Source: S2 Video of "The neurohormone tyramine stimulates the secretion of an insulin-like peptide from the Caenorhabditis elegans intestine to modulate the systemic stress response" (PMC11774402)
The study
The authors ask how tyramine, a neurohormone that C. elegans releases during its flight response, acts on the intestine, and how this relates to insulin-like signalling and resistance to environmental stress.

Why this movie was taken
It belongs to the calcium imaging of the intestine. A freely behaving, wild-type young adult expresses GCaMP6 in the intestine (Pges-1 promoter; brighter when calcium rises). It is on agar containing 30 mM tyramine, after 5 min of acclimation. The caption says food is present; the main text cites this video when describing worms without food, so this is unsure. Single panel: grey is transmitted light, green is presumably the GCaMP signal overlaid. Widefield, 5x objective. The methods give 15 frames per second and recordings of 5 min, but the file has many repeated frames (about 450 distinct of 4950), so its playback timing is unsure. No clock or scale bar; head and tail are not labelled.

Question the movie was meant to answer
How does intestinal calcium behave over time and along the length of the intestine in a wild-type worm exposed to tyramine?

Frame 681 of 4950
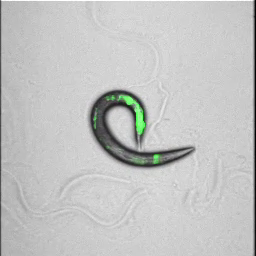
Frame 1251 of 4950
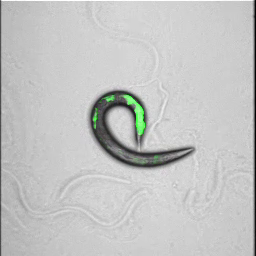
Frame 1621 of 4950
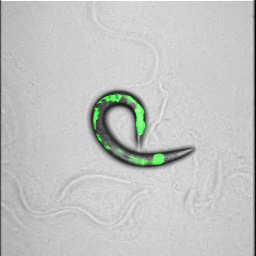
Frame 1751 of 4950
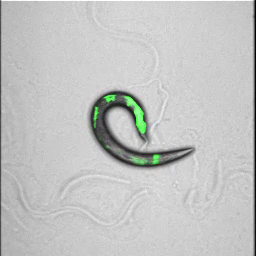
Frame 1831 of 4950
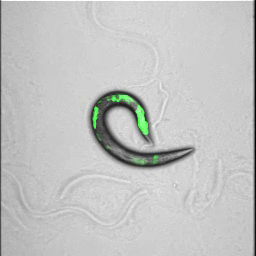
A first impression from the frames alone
One coupled epithelium runs several calcium rhythms at once, slower toward the head. Frames and notes: the rearmost edge pulses about every 6-7 s, the bend about every 10-12 s, and the anterior block fills at irregular intervals of 16-32 s. Established: the fed intestine normally makes one wave per defecation cycle, about every 45-60 s, starting posteriorly and shared through gap junctions. Inference: under tyramine the gut behaves like a chain of weakly coupled oscillators, with a frequency gradient that coupling no longer unifies. Strong IP3 drive could speed each cell to its own rate, or coupling could be reduced. This may be a distinct gut state and not simply a faster defecation clock.

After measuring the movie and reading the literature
Different gut regions pulse at different rates
In one worm exposed to tyramine, calcium in the rear, middle and front of the gut pulses about every 11, 10 and 24 seconds and the regions drift out of step, whereas an untreated worm's gut makes one shared wave about every 58 seconds.

No movie here tests an untreated unfed worm, a gap-junction mutant or raw traces, so what follows describes a pattern in one worm; its cause is inferred.

A fed worm's intestine normally fires one calcium wave per defecation cycle, from tail to head. Untreated S1 shows this: five waves, median spacing 58.3 s at both ends. The question was whether the tyramine-treated worm runs several rhythms, slower toward the head.

I straightened the worm in all five movies and followed the green signal along the body. The clock is secure: the title card gives 10x playback, and S1, S4 and S5 line up with Fig 5. The tail is correctly identified.

Several rhythms coexist. The gut at 17-21% from the tail cycles every 11.4 s, at 37-45% every 9.8 s, and the foremost ring every 24.4 s on average (12 pulses, 16-32 s). The 22-32% and 37-45% regions slip by about three cycles in 300 s, and ring pulses show no phase lock to the faster rhythms, though with only 12 events.

The claimed gradient is wrong. From 18 to 44% the rate rises toward the head, and gradually, so neither "slower toward the head" nor sharp blocks is right. The region behind the ring is irregular. The 6-7 s rearmost rhythm is weak and lies on the edge of a nearly saturated block where small tail movements matter.

Independence of the ring is not proven. Its head side rises first in 11 of 12 pulses, but that also happens in 8 of 8 in the tyra-3 movie, where the ring follows the whole-gut wave. The middle gut was visibly active before 8 of 12 pulses.

Fast posterior cycling recurs in 2 of 4 other movies, unfed wild type and tyra-3, both with tyramine; there the anterior follows a whole-gut wave every 32-35 s. It is absent without tyramine and in itr-1, one worm each. The unlocked ring recurs in 0 of 4.

The paper already says tyramine causes fast waves that begin at many sites and travel both ways, and Fig 5B shows an irregular slower anterior band over about 11 s chevrons that look locked. Regional periods and phase slip are what I did not find there. Frequency steps between weakly coupled pacemakers are known in mammalian gut (abstracts), so this is a new case of a known kind. Strong local IP3 drive is the likeliest cause (about 0.5); conduction block from one clock remains open (0.25).

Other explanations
1) Threshold or codec artefact creating extra cycles (0.08). For: thresholded display, keyframe steps. Against: regular cycles (posterior intervals 10-12 s) and a similar pattern in the paper's raw-intensity Fig 5B.
2) One clock with conduction block, the anterior answering every second or third wave (0.25). For: 24.4 s is about 2.4 times 10 s; middle active before 8 of 12 ring pulses; hidden subthreshold waves possible. Against: intervals spread over 16-32 s and no phase lock.
3) Reduced gap-junction coupling (0.2; can coexist with the favoured view). For: phase slip. Against: S3 and S4 still carry whole-gut waves under tyramine. No innexin data.
4) Body or tail movement (0.05 for the main rhythms, about 0.4 for the 6.4 s edge rhythm). The red channel shows peaks at similar periods, but the overlay alters that channel, so this control is not clean.
5) Immobility, or 30 mM tyramine acting apart from TYRA-3. For: posterior fast cycles persist in the tyra-3 movie (median 10.0 s at 30-36). Not testable here.

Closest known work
Nearest opened: PMC11774402 (source): same movie, same multi-site bidirectional fast waves, and a figure showing a slower anterior band. New here: the measured regional periods and the phase slip in one worm. PMC9374441 (opened): flr-1 loss disrupts calcium rhythm in posterior cells, and it cites ITR-1 overexpression as shortening the period; the passages read do not compare regions. PMC7494877 and PMC4740389 (abstracts only): frequency steps at low coupling, or a frequency gradient, in mammalian small-intestine pacemaker networks; different tissue. PMC4657007 (abstract only): normal defecation period 50-60 s. The 2005 isolated-intestine study (Espelt) could not be opened, so earlier description there is not excluded.

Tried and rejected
Head-tail inversion: suspected, rejected. Misread time base: rejected by the title card and by matching S1, S4 and S5 to Fig 5. Steady gradient: rejected by the regional periods. Sharp frequency plateaus: not supported, cycle counts rise gradually from 18 to 44. Head-first rise as proof of an anterior pacemaker: dropped, because S4 shows it too. Coherence as proof of uncoupling: dropped, because adjacent bands of similar period also score low. Phase-locked anterior firing: not supported, low power. Matching S2 to the Fig 5B worm or Fig 5D worm 2: event times differ. Movement as source of the main rhythms: unlikely, midline length stable (198-207 px). The first phase script failed, rerun as a check.

